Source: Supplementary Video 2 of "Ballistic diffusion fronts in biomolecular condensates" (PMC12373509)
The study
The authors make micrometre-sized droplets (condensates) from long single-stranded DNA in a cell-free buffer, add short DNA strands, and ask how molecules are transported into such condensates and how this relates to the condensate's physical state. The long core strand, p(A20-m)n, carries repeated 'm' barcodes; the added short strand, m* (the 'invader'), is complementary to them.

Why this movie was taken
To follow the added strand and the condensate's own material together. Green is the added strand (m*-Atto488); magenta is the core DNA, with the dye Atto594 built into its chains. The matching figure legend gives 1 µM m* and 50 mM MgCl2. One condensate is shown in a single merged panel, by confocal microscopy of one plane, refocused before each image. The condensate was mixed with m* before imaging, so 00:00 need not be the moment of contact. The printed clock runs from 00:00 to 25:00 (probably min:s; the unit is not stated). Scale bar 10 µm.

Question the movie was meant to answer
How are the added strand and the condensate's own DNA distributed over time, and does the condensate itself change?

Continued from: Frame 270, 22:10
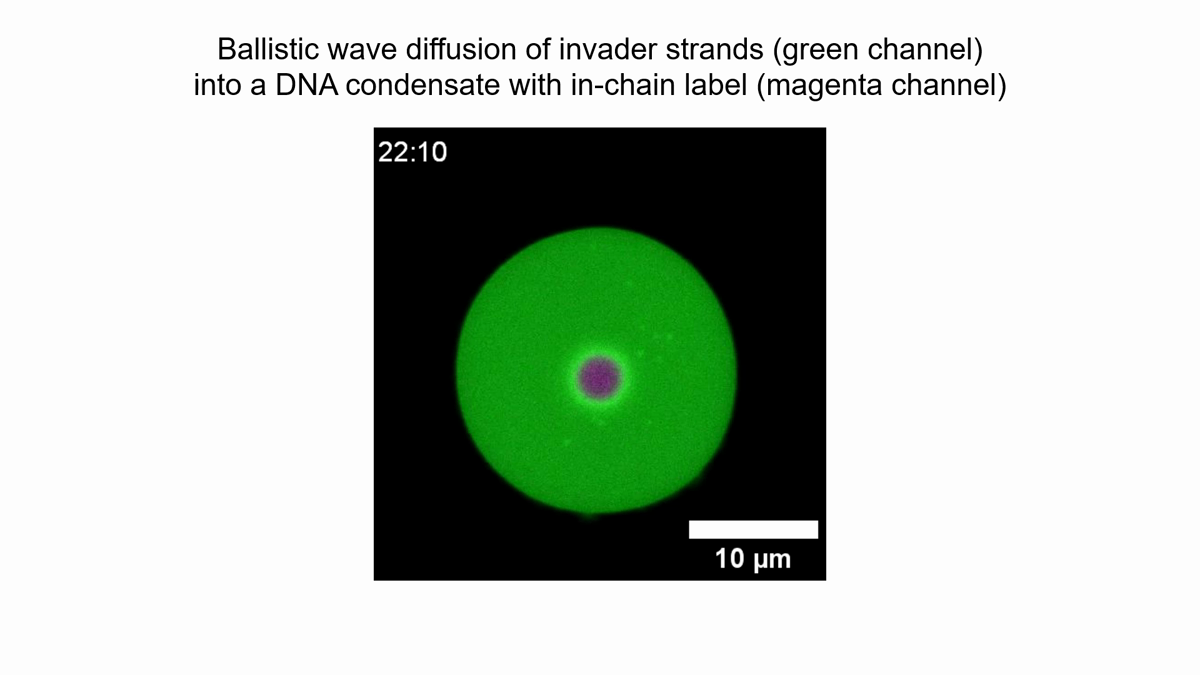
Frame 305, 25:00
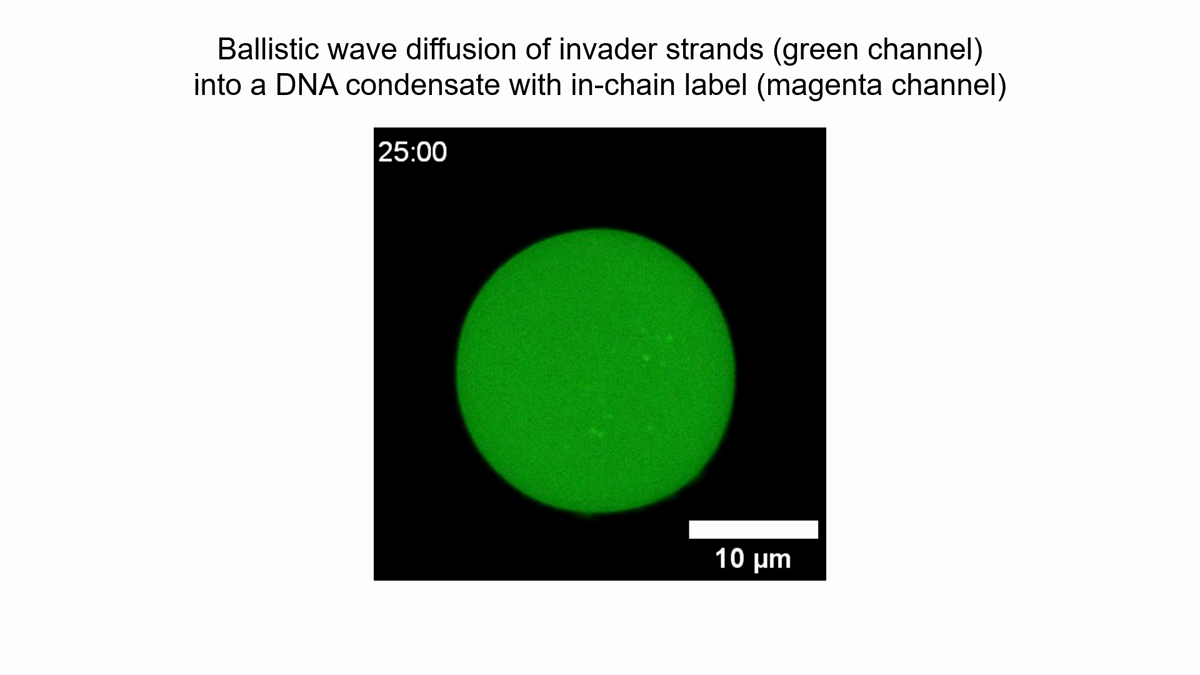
The invader closes on the centre, and the last dense core visible in this plane disappears. The core narrows from about 3.5 to 2.1 µm across in the first minute, a front speed near 0.7 µm per minute. It can no longer be told apart in the overlay by about 24:00, and the last excess of core-DNA signal is gone by about 24:20. The m* rim merges into a central bright patch that fades within about a minute. This supports the earlier guess that the rim is freshly bound DNA still swelling, although core passing above or below the plane could look similar.

Over the whole movie, the core's cross-sectional area shrinks at a roughly constant rate. A sphere eroded at constant speed should lose area ever more slowly, even if cut off-centre, so an off-centre plane cannot rescue constant speed; diffusion-limited supply alone doesn't fit either.

The condensate ends nearly uniformly filled with m*, about 22 µm across and intact. Its core-DNA signal is now low and even everywhere, and m* is not simply outshining it. Twofold dilution explains only part of the drop, so the built-in dye may have dimmed in the duplex or swollen surroundings, or the display may cut off weak signal; loss of the DNA itself is less likely from an intact condensate but cannot be excluded. Specks nearest the former core drift slightly outward, then stop, and the flattened flank persists, as expected of a gel-like or very viscous material whose swelling has ended.

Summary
The condensate's long core DNA is a dense store of m barcodes. Invader m* enters from the buffer and is probably captured at the first free barcodes it meets, so it advances as a sharp front. Behind the front, chains become m*-rich and swell, probably because stiffer, more charged duplex packs less tightly. The sharp front probably also needs a dense, arrested core: in another movie of this study the invader enters as a smooth gradient at 15 mM Mg2+, and related condensates become more arrested as Mg2+ rises (PMC12423304).

At 00:00 an m* shell about 3 µm thick already surrounded an uninvaded core about 13 µm wide. The front moved inward at a nearly constant 0.16 µm per minute until about 09:00. It then gained speed gradually, to 0.2 by 15:50, 0.26 by 19:00 and 0.4–0.7 after that. The core could no longer be told apart by about 24:00 and its last signal was gone by 24:20; a central m* patch faded by 25:00. Meanwhile the condensate widened from about 20 to 22 µm and stayed intact. If it is spherical, invaded DNA expanded about twofold overall, from about 2.5-fold early to about 1.5-fold late.

Neither constant-speed conversion nor diffusion-limited supply alone explains the whole course.

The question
The movie answers the distribution part largely and the physical-state part only partly. m* and dense core DNA occupy separate concentric zones: m* fills the shell with a bright rim at the front, while the core shows almost no m* and keeps its brightness for the first ten minutes (00:00, 08:40, 09:30). Later the small core dims slightly and gains a faint m* haze (19:00, 22:10), either from overlapping shell light or from slight leakage. By 25:00 m* fills the plane almost evenly.

The condensate does change: its outer diameter grows as its core shrinks, so it swells rather than dissolves. Core-DNA signal is about nine times weaker in the shell than in the core, far more than twofold swelling gives. Dye dimming or display scaling must therefore contribute, unless DNA is lost, and the shell's signal cannot be read as a DNA concentration.

The early constant speed, sharp front and swollen shell behind it fit a ballistic wave. They resemble penetrants entering glassy polymers, where a sharp boundary moves at nearly constant speed because the swollen material lets supply through easily (PMC5312762). The later acceleration is an added feature.

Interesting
1. The core's cross-section loses area at a nearly constant rate (about 5.5–7 µm² per minute), so the front speeds up as the core shrinks. An off-centre plane is unlikely to be the cause, since the front stays sharp and other condensates in the study also speed up late. Swelling stress on a small core, or easier m* passage through loosened shell, could contribute. I am fairly sure of the pattern, not the cause. Imaging full z-stacks at several m* concentrations and condensate sizes would test it.

2. m*-bright specks appear beside the front, mostly late and in the inner region, and many remain at 25:00. The clearer ones also carry extra core-DNA signal, so poorly swollen or entangled DNA clumps are more likely than aggregates of m* alone. Separate core-DNA images at higher gain and an m*-displacing strand would test this.

3. Specks drift outward by about 1 µm late, far more than the outer surface moves, then stop, and the flattened flank persists. The inner shell may swell against an outer shell that is compressed or held by a thin duplex skin like that of related condensates (PMC12423304); I am fairly unsure, because specks may also move through the plane. Labelling the surface, bleaching spots on the core DNA in shell and core, or fusing condensates before and after invasion, would test this.

